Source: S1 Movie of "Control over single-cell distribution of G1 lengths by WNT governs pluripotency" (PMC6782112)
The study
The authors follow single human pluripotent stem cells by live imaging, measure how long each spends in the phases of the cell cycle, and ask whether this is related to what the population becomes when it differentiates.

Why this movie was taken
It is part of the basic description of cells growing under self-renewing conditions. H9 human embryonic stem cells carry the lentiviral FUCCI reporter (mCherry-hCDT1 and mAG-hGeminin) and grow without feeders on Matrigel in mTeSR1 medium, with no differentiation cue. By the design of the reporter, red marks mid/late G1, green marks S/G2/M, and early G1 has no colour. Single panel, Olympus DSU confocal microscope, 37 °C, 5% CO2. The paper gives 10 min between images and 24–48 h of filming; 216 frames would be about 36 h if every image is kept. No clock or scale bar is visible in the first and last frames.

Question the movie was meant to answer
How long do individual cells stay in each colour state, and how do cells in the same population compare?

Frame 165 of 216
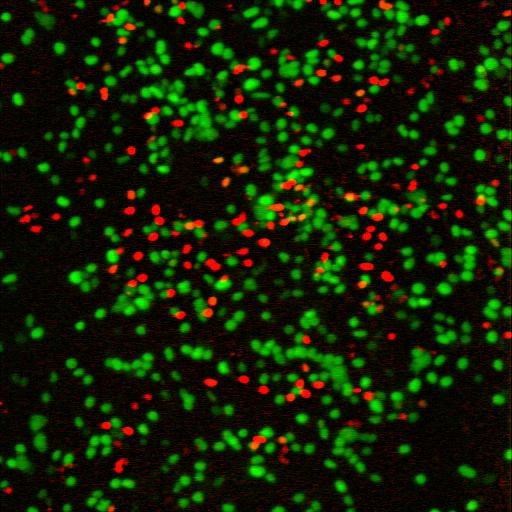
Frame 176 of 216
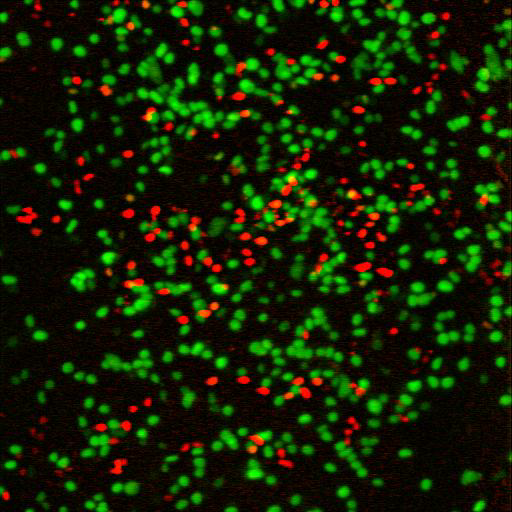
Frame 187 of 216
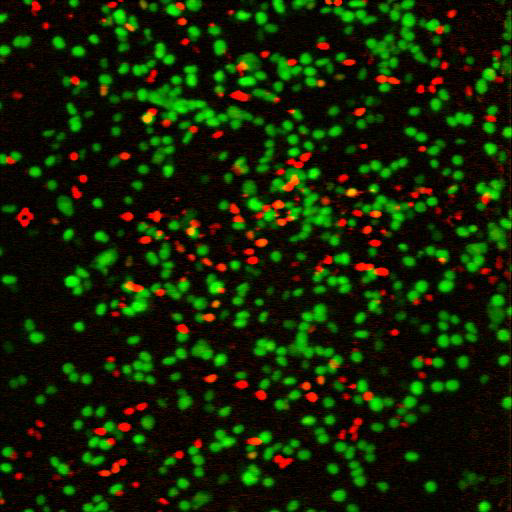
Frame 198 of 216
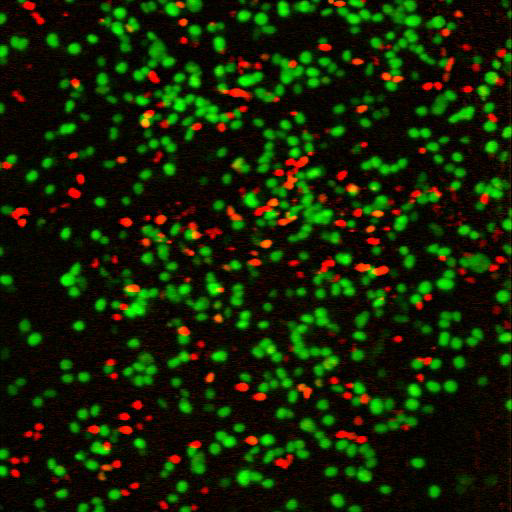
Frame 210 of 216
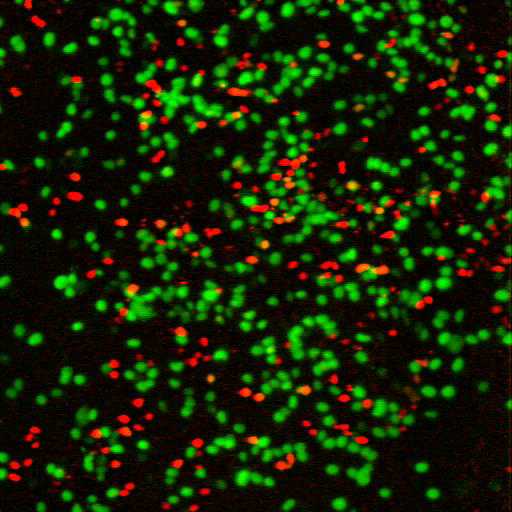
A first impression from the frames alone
A nucleus appears to carry both reporters strongly for about 8 h, far beyond the usual 1-2 h G1/S overlap. A bright double-positive signal recurs at almost the same place in sampled frames from about 165 to the end, neither losing CDT1 nor becoming purely geminin-positive. Normally geminin rises once APC/C switches off and SCF-Skp2 then clears CDT1. A stable double-positive state would mean that APC/C is off while CDT1 clearance fails or is balanced by synthesis: a stalled G1/S transition, low Skp2/CDK2 activity, or unusually high CDT1 reporter expression from its lentiviral insertion. The main alternative is two stacked cells, one CDT1-positive and one geminin-positive, since this region is dense.

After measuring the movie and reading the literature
Lasting yellow nucleus is probably two overlapping cells
A stem-cell nucleus that seems to glow red and green for about eight hours is most likely a red cell and a separate green cell that drifted over one another, since both were visible side by side for eight hours beforehand.

The test that would settle this, depth at the site, cannot be run: the movie is a single plane. The conclusion concerns one spot and rests mainly on its history.

In this reporter a nucleus leaving G1 gains geminin (green) while CDT1 (red) is being removed. Eight hours with both would suggest a cell stuck at that gate. The first reader chose one such spot and named two stacked cells as the main alternative.

The spot is real, bright in both colours from frame 162 to 216. Followed backwards it comes apart. In 49 of 49 frames from 112 to 160, about 8 h, a red nucleus and a green nucleus lie side by side, 4.5 to 9.3 px apart. At frame 121 green is 9 at the red centre and 82 in the neighbour. At frames 160-163 the two meet: green at the red centre jumps from 70 to 151, while total green around the green body does not jump (104, 106, 117). That is what an arriving cell does, and no second green body is left behind.

Afterwards they part by at least 2.5 px in 14 of 55 frames, and are never closer than that for more than 2.5 h in a row. This second line of evidence is weaker than it looked. In six truly double-positive nuclei the same measurement gives 20 of 221 frames, but one crowded control gives 15 of 45, and a tighter window shows 1 of 55 for the target. Parting alone would not prove two cells.

The last nine frames also go against a pure overlap: red and green are co-centred in 9 of 9 and the green body is larger. The red cell may have begun its own ordinary transition then, for at most about 3 h. Renewed superposition would look the same.

Red leakage is excluded: green was 6-10 under the same red nucleus at frames 112-118.

Elsewhere in the movie single nuclei do carry both colours for hours: in 110 automatically linked handoffs the median is 2.6 h and 22 last 4 h or more. Red clipping, crowding and unchecked links make this a lead only; its correlation with red duration drops to 0.20 when red brightness is removed. The paper scores G1 to green-on and S/G2/M from red-off, leaving this interval out, and none of the seven figures opened plots it. The nearest paper opened puts CDT1 removal at about 30 min after S entry.

Conclusion: two overlapping cells, about 88% likely. Stalled CDT1 clearance is not supported, and its mechanism was not tested.

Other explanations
1) One nucleus stalled at G1/S for 8 h: about 7%. For: 41 of 55 frames within 2.5 px. Against: the green body has its own 8 h history beside the red one, and total green does not jump at the merge; a newly green red nucleus would leave that neighbour visible as a second body, and none is seen. 2) Superposition first, then a real G1/S overlap in the red nucleus during the last 1.5 to 3 h: about 45%, compatible with the best explanation. For: co-centred in 9 of 9 frames from 208 to 216, a larger green body (thresholded area median 60 px against 41 in 162-207), slightly lower red. Against: renewed full superposition looks the same; red is clipped. Mechanism untested. 3) Red leaking into green: under 2% (green only 6-10 under the same red nucleus at frames 112-118). 4) Repeated frames or channel shift: under 2%; no repeats, and uncrowded double-positive nuclei have red and green within a median of 0.4-0.9 px.

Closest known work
Nearest by subject: PMC7614657 (opened at passages). CDT1 takes about 30 min to be degraded after S-phase start, with geminin still low. Same: CDT1 persists past S entry. Differs: PCNA-linked markers and endogenous CDT1, minutes rather than hours. PMC10958192 (opened at passages): with Fucci(SA) yellow cells have 2-4C DNA and the G1/S transition is highlighted; HeLa, no persistent yellow. Nearest for the artefact: PMC4320234 (opened at passages), compact mouse ES colonies obstruct single-cell FUCCI viewing; and PMC11219882, tightly packed monolayers had to be tracked by hand. PMC9258891: FUCCI tracker, nothing on overlap in the passages. Left as new: nothing from the named spot beyond one worked example of a false yellow nucleus.

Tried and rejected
Bleed-through, repeated frames, channel shift: rejected. Re-separation as proof of two cells: rejected as sufficient on its own, because one crowded control parts as often (15 of 45 frames). Tracing both bodies before frames 99-106: automatic tracks broke in a crowded group, so no G1 length is claimed. Field-wide overlap rising from 0.17 to 0.83 of a shifted control: compatible with piling, but real double-positive nuclei contribute, so not used as proof. Overlap length as proof of stalling: rejected because red is clipped.

